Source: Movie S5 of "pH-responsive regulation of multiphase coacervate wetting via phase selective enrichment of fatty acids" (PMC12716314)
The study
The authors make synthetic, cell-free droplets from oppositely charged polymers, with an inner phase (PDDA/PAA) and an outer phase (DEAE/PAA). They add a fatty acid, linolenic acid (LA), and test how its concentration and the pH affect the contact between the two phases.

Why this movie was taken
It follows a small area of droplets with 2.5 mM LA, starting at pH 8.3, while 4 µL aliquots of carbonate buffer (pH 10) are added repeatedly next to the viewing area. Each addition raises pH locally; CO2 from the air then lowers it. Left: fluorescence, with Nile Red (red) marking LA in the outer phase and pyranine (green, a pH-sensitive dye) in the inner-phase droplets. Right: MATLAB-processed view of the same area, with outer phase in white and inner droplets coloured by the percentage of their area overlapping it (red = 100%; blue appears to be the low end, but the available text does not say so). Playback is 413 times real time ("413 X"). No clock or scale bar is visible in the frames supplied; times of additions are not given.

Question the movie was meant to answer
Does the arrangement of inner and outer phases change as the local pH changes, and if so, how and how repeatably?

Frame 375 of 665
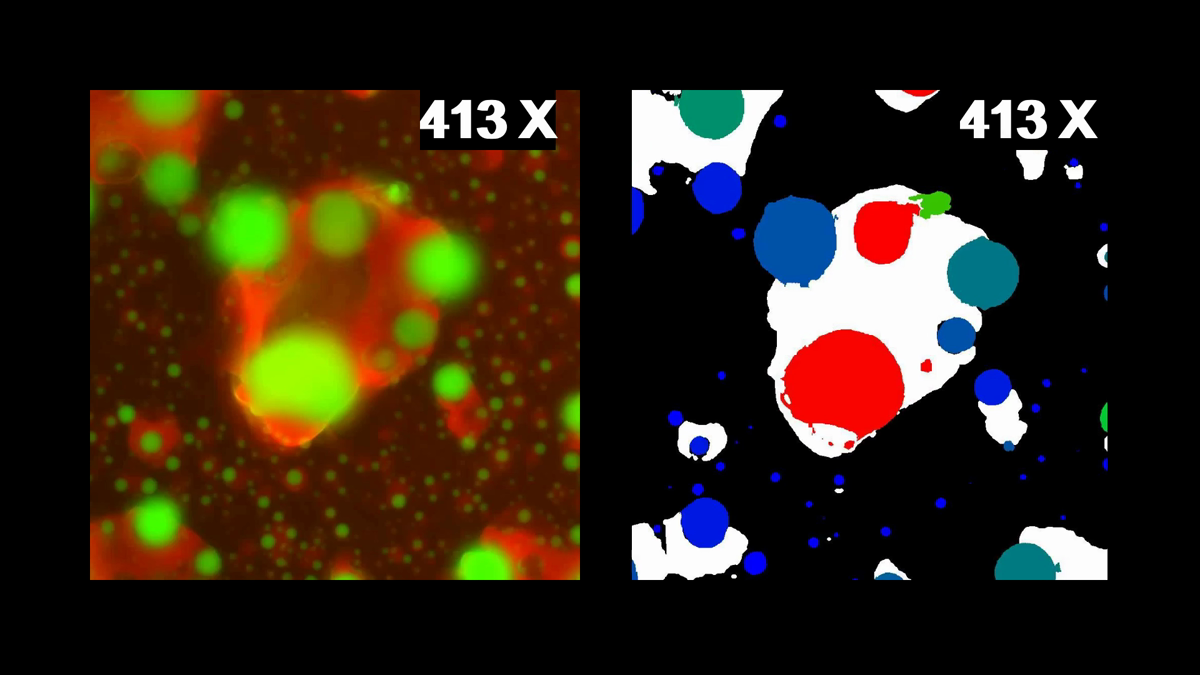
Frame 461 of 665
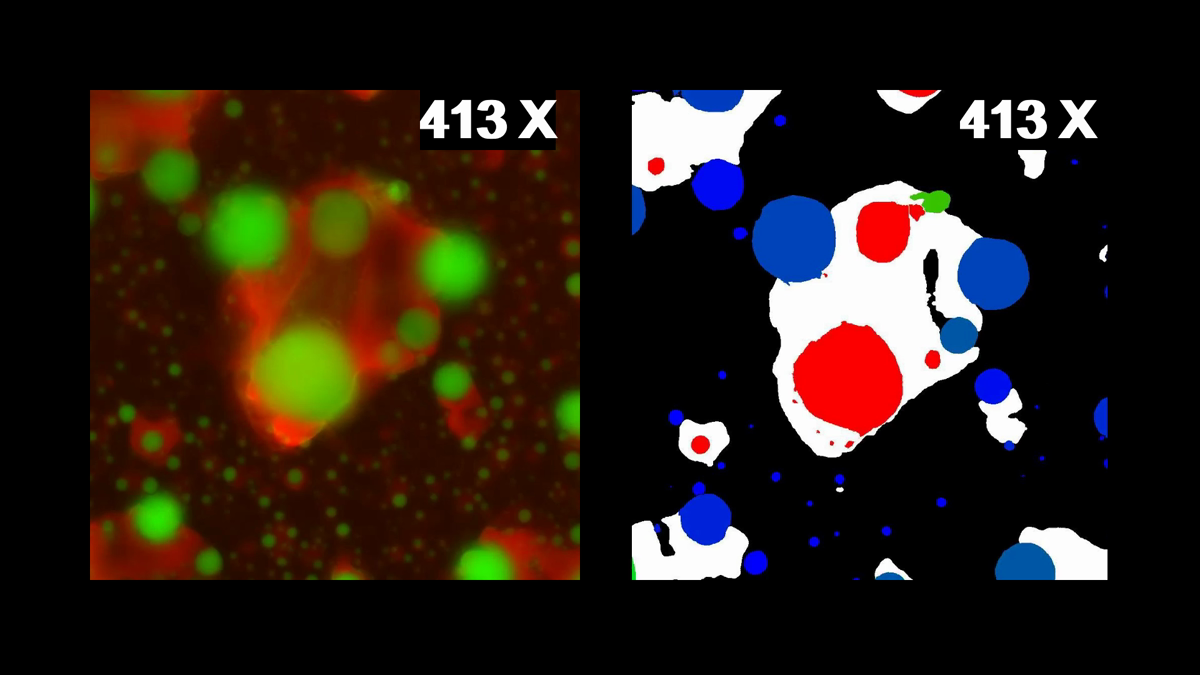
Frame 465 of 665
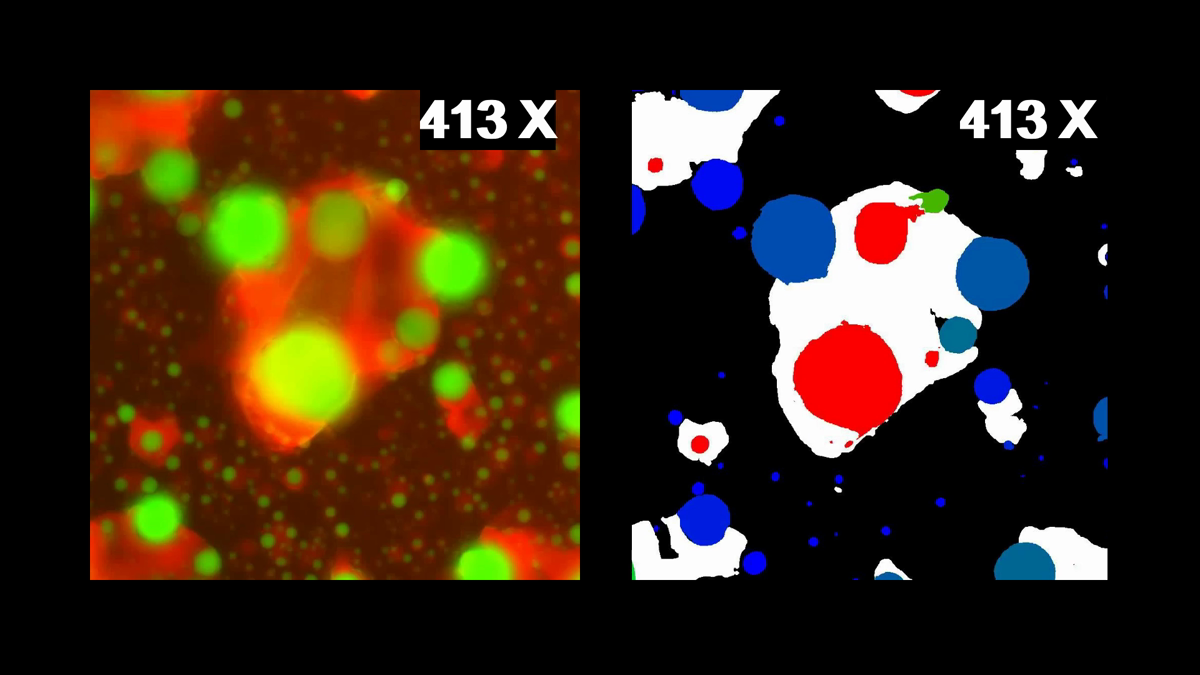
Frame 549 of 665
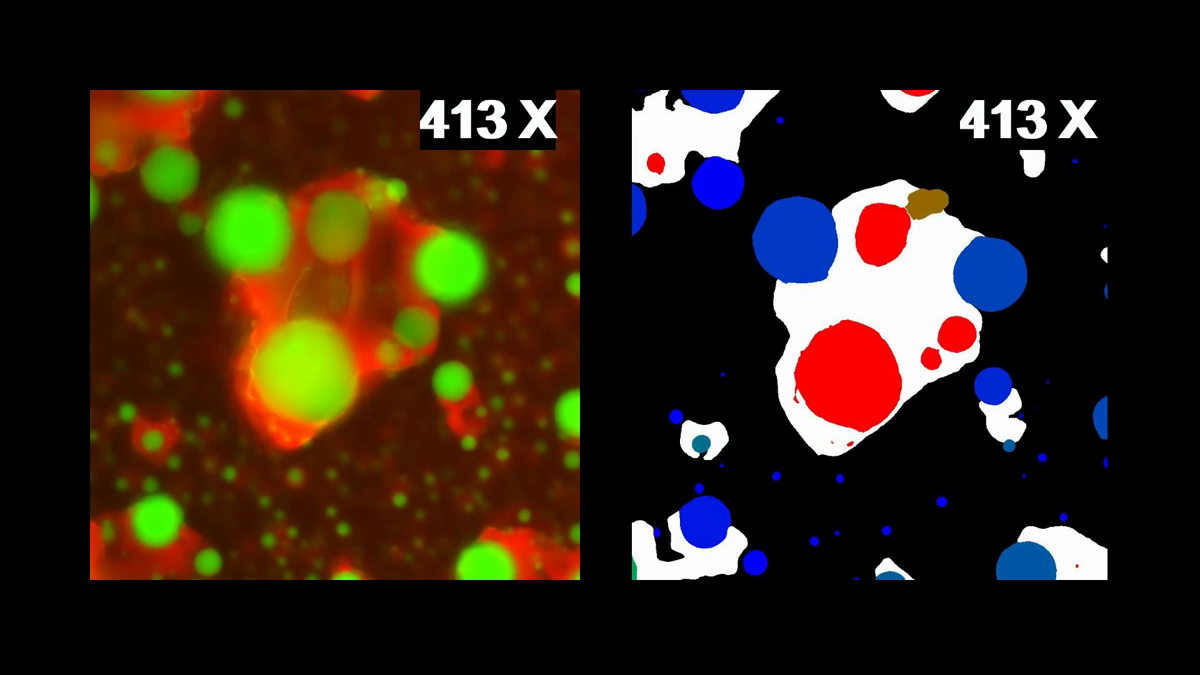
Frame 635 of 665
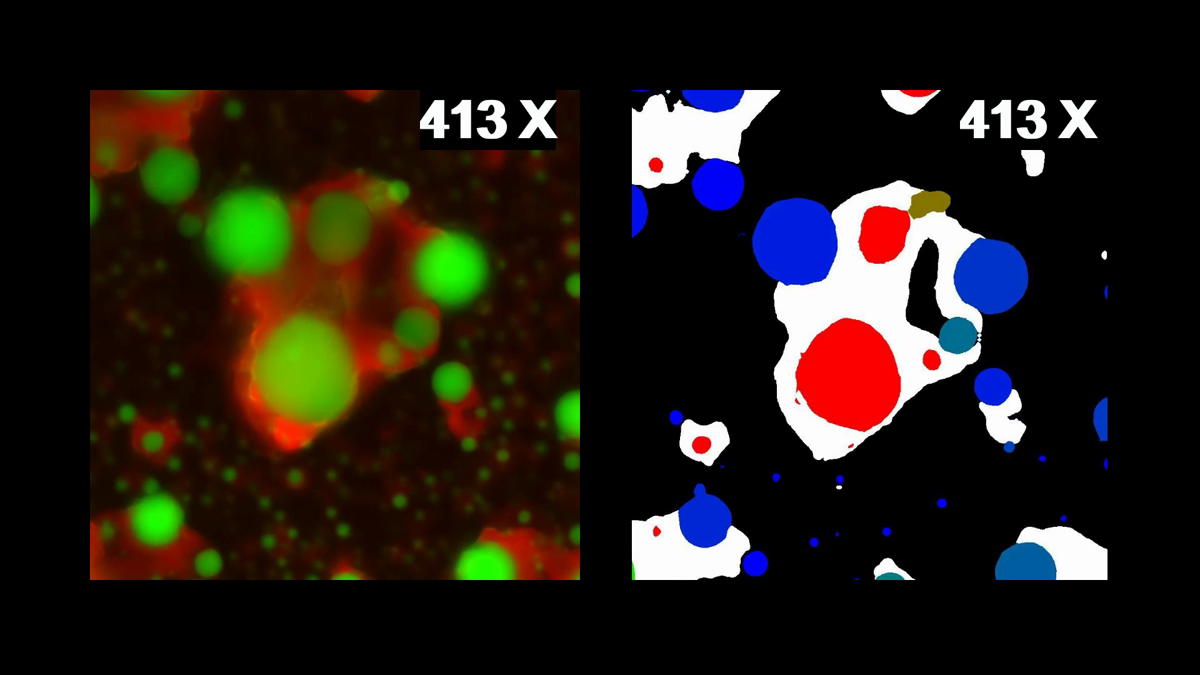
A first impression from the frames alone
The outer phase appears to stop relaxing its shape while an inner droplet still rounds up. Seen: early on, the outer phase pulls a bent, branched body into a compact oval within tens of frames (19-57). After the fifth release it keeps an angular outline with a tapered lower end for nearly 290 frames, and a shallow waist forms. Inside the same body, the broad lower inner droplet rounds from an oval by about 461. Established: liquid droplets round at a rate set by tension over viscosity and size, and coacervates can stiffen or gel when charge balance or salt changes. Inference: the outer phase may have become much more viscous, gel-like or pinned to the glass, or its tension with water may be very low. Any of these could explain the missing fifth return without invoking carbonate build-up.

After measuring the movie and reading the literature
Droplet keeps an angular shape; cause untested
One two-phase synthetic droplet keeps an angular outline for about an hour after the fifth base addition, but it was already non-round and nearly still in one earlier cycle and its interior kept rearranging; sticking to the glass is the likeliest cause, though nothing in the movie tests it directly.

The decisive tests, a side view of the body on the glass and mobility of the outer phase after cycling, cannot be made from this movie. What follows concerns one body through five cycles.

The first reader saw an outer phase that flows early and then, after the fifth base addition, keeps an angular outline while an inner droplet rounds. The late persistence is real. Outline overlap with frame 375 is 0.96 at frame 461 and 0.92 at 661, over about 66 minutes at an assumed 30 fps, which matches Fig. 3e.

The contrast is weaker than it looked. The body compacted early, with a time constant of about 3 minutes, but stayed oval: aspect ratio 0.60 at frame 57, 0.66-0.68 in cycle 2, much as at the end. In 1 of 4 earlier cycles, cycle 2, it was also nearly still, overlap 0.955 from 127 to 169, and it re-wetted afterwards. Against this reading, that still window is short, the other three earlier cycles kept moving, and the late outline is stiller at equal lag (mostly 0.97-0.99 against 0.93-0.94). A late slowing is not excluded.

The interior was not frozen. The large inner droplet, probably newly merged, reshapes over about 40 frames, and a dark channel closes by about 661 (by eye). This argues against a solid gel and allows a very viscous liquid. Published capillary velocities predict seconds to about a minute for a free drop this size (my calculation).

Pinning to the glass is my preferred cause, at about 50%. The authors silanised coverslips because coacervates wet them, and the oleic-acid movie shows angular patches before base is added. Drops at the same acid level and pH 9.3 stay round to six hours (Fig. S12), but that fits stiffening by cycling equally well, and argues against pinning if the same coverslips were used. Stiffening stands at about 25%. Green droplets against the rim explain many concave sides.

The wider-field movie S4, the same experiment, has masks too noisy to decide (13-17 bodies).

The paper prints the angular body in Fig. 3d without comment and ascribes the stalled cycle to pH possibly staying above 9 (Fig. S19). Surface wetting and slow rounding of gel-like coacervates are known (PMC10275638). What remains is a modest measurement on one body and a caution that shape, and perhaps overlap, in this assay may carry a substrate contribution.

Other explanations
A. Large rise in outer-phase viscosity over the cycles, about 25%. For: the source reports a two-order viscosity rise with LA substitution; the late outline is stiller than cycle 2; the channel takes about an hour to close; the inner droplet takes minutes to reshape where PDDA/PAA (0.062 s/um) predicts about 1 s. Against: cycle-1 compaction was already slow (about 3 min), and the inner droplet reshapes over about 40 frames within the red phase, so a solid gel is unlikely. Test (FRAP, beads after cycling) cannot be run.

B. Very low outer-phase/water tension from high pH or salt, about 10%. For: the authors invoke ionic strength for OA fatigue (Fig. S20). Against: a lasting sharp tip. No tension data.

C. Static balance with attached droplets without pinning, about 10%. For: concavities sit at dewetted green droplets. Against: no large droplet at the tip apex. Force balance not fitted.

D. Display or segmentation artefact, about 5%. Against: outline plain in raw red frames; artefacts do affect late solidity.

Missing fifth return: the authors' account (pH above 9) is simpler, but they call it "possibly" and local pH was not given. One cycle that re-wetted from a still outline is weak evidence that outline arrest does not block re-wetting.

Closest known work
Nearest opened: PMC10275638 (passages). RNA/poly-lysine coacervates wet, spread and merge on unpassivated wells; passivation is called standard to prevent wetting and adhesion effects; non-spherical gel-like condensates later round up. Same: surface wetting and slow viscous relaxation both set coacervate shape. Differs: one phase, different chemistry, no pH cycling.

PMC12716314 (source, opened): same body shown; viscosity rise and missing fifth recovery reported; no outline analysis.

PMC12232295 (opened by keyword, no match): protein-controlled multiphase wetting; nothing learned on outlines.

PMC8811844 (search listing only): kinetically trapped FUS condensates with arrested coalescence; resembles rival A.

Left as new: only the measurement that one cycled two-phase body holds a non-round outline for about 66 min while its inner droplet and channel rearrange. The cause is not new and not established.

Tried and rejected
- "Equally still in cycle 2" (my first wording): narrowed to comparably still over 42 frames, in 1 of 4 earlier cycles; the late outline is stiller.
- S4 per-body overlap: too noisy. Median IoU 0.87 (127 to 169, 17 bodies), 0.70 (265 to 301, 16), 0.82 (375 to 415, 13), 0.89 (415 to 461, 13), 0.84 (415 to 661, 13), with failures down to 0.03; whole field 0.865 against 0.881. It neither supports nor excludes a late freeze.
- My green-channel segmentation of the inner droplet merged red surround; authors' mask used.
- Raw red-mask solidity after 505 falls through dimming and false holes; closed masks used.
- S4 timestamps illegible.
- Channel width and inner-droplet time constant were not fitted.

